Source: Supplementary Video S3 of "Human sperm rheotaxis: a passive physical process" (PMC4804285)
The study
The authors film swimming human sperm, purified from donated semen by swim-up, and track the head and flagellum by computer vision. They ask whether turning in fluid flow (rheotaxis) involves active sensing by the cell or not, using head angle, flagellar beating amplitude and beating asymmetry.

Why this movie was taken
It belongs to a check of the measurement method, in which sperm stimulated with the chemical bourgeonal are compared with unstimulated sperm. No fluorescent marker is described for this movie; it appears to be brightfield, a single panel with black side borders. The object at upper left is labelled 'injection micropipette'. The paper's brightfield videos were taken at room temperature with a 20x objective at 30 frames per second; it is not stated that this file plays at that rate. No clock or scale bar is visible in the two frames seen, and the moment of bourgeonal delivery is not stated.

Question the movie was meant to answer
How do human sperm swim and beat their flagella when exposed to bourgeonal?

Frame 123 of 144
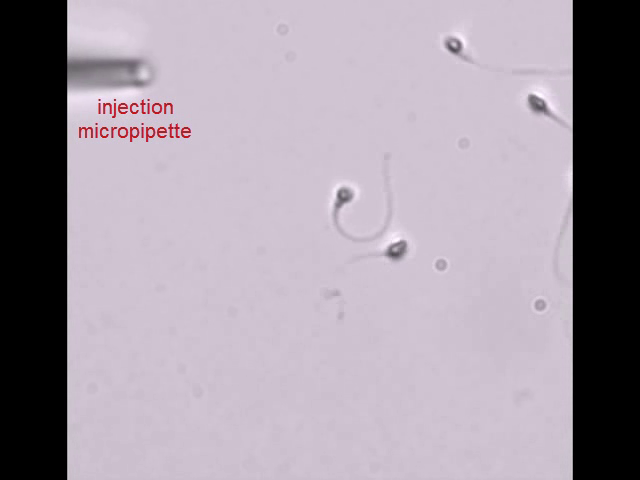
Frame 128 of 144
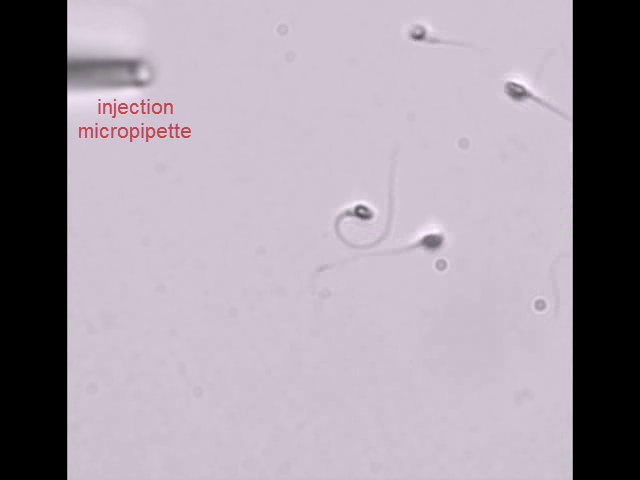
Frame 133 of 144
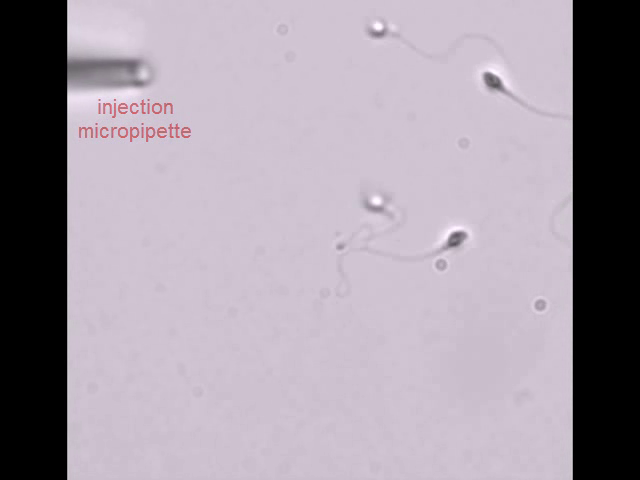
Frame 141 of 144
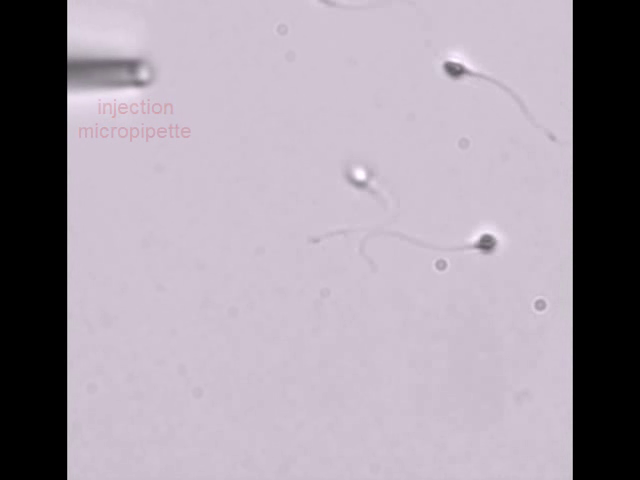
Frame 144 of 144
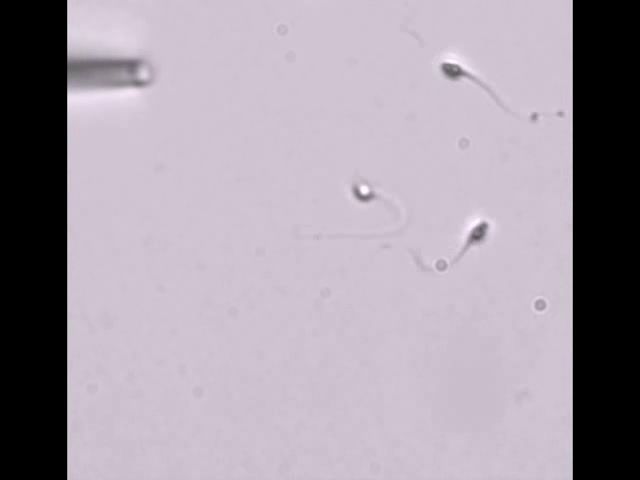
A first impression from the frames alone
Cell seems to leave its depth at the fourth release and stay there, and its long holds stop at the same time. Seen: through frame 128 this head is dark-rimmed and in focus. At frame 131 it blurs, and in the views at 133, 135, 139, 141 and 144 it has a bright centre and the tail is fainter, while the neighbour's head stays dark. The notes mention tilting at the release but not that the change lasts to the end. The last long hold ends at this transition and the following bends alternate within a few frames. Inference: the deep bend probably lifted or tilted the cell away from its former swimming depth, perhaps from the glass. Other work links hyperactivation with release from surfaces. If so, the long holds may depend partly on a nearby wall or on contact, not only on the internal calcium state. One coincidence in one cell cannot show this.

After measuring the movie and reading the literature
Folding sperm leaves focus; wall link unsupported
As its tail sprang open for the fourth time, one chemically stimulated human sperm went out of focus and stayed so for the last 11 distinct images of the clip, but nothing shows that its long tail-bends depended on a nearby wall, because the same cell also beat without long holds while in focus and its holds were already getting shorter.

A human sperm exposed to bourgeonal folds its tail deeply, holds the fold and springs open several times. The first reader saw its head turn bright at the fourth release, and suggested that it had left its depth and that long holds might need a nearby wall. Neither depth nor wall distance can be measured here: there is no z-stack and no second stimulated brightfield movie.

The loss of focus is real in this one cell. With copied frames removed, the halo round the head falls from 26 to 9 grey levels between successive images and stays at 8-16 in 11 of 11 remaining images; in 71 earlier ones the minimum was 16.7, a narrow margin. A static particle, the neighbour (0 of 52 frames) and a fourth cell (0 of 21) show no such loss, so the microscope did not move. The head is not bright throughout: the centre is dark at 136, with the halo still low. That argues against roll alone, though not conclusively, since halo and centre brightness covary weakly in three of four cells. Published human sperm images show this contrast inversion across focus.

Its cause is untested. I favour the fold opening partly out of plane: part of the tail looks end-on at 131, and a reversible halo drop accompanied the release at 106. But only two of four releases show a clear drop. A third cell that was not folding also lost its halo at 126-135. And the neighbour's head was nearest, 39-43 pixels, at 129-130, with its tail crossing in projection, so a push from it remains possible.

The wall idea is not supported. Holds lasted roughly 11, 18, 10 and 6-7 unique images by eye; the last three were shortening before the cell left focus. The same cell changed bend within a few frames at 68-80 while in focus, so that depth is not sufficient for long holds. Eleven images afterwards cannot contain an 18-image hold. The authors' stated swimming plane, about 10 um above the dish for fluorescence runs, does not suggest contact.

The source paper does not report the event in the text, supplement or figures opened. It analysed only sperm staying in focus, and both stimulated traces, Figs S1 and S2, stop at 3.1 s. The unstimulated brightfield movie shows no lasting loss of halo in three tracks; the two fluorescence movies cannot test it.

Verdict: one cell went off focus at one release, an instance of known three-dimensional sperm motion. The link to hold length rests on one coincidence; a multi-plane recording of many cells would be needed.

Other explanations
1. Roll at unchanged depth, about 20%. For: centre and halo covary weakly in 3 of 4 cells; mouse heads brighten at roll transitions. Against: 0/52 neighbour and 0/21 fourth-cell frames reach half the normal halo; at 136 the centre is dark and the halo still low.
2. Push from the neighbour (contact or flow), about 30% as a contributor. For: its head comes closest just before the change, 39-43 px at 129-130 against 65-76 px at 125-128, and its tail crosses the focal cell in projection at 126 and 131-133. Against: the release at 105-106 also dipped the halo with the neighbour about 180 px away; contact in depth cannot be judged.
3. Refocus or stage drift, under 3%: static particle and two cells unchanged.
4. Internal (for example calcium) change shortening the holds, about 40% for the shortening: it began before the shift. Calcium was not imaged in this movie.
5. Holds seem to stop only because the clip ends, about 40%: 11 unique frames. Rivals 4 and 5 concern the holds, 1-3 the focus change.

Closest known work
Nearest: PMC10729817 (opened by keyword), multi-plane brightfield of human sperm: head contrast inverts with focus position and rotation. Same optical signature. What is left as new is only that it begins at a fold release in one bourgeonal-treated cell.
PMC4354980 (opened by keyword): mouse sperm, hyperactivated included, have a bright head at roll transitions. Differs: ours lasts, with halo loss.
PMC5134015 (opened by keyword): simulated hyperactivated sperm leave an adhesive wall and later return. Same surface-leaving idea; no depth-dependent holds in the passages read.
PMC13187331 (opened by keyword): hyperactivated bull sperm near surfaces; context.
PMC8812456 (opened by keyword): calcium oscillations with behaviour switching in 12 of 35 free-swimming human sperm; supports the internal rival.
PMC6023239, PMC8249298, PMC8319204 (abstracts only): 3D sperm tracking.

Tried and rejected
Centre brightness alone as depth measure: rejected; a third cell flips frame to frame. Tail faintness alone: rejected; already low at 111-118. Automatic hold segmentation: overlapping and self-crossing tails lower the scores even inside a hold, so hold lengths are visual. S1 centre brightness as control: capped at about +24 by saturation. Global focus change: rejected. Halo as a roll-independent measure: not fully upheld.

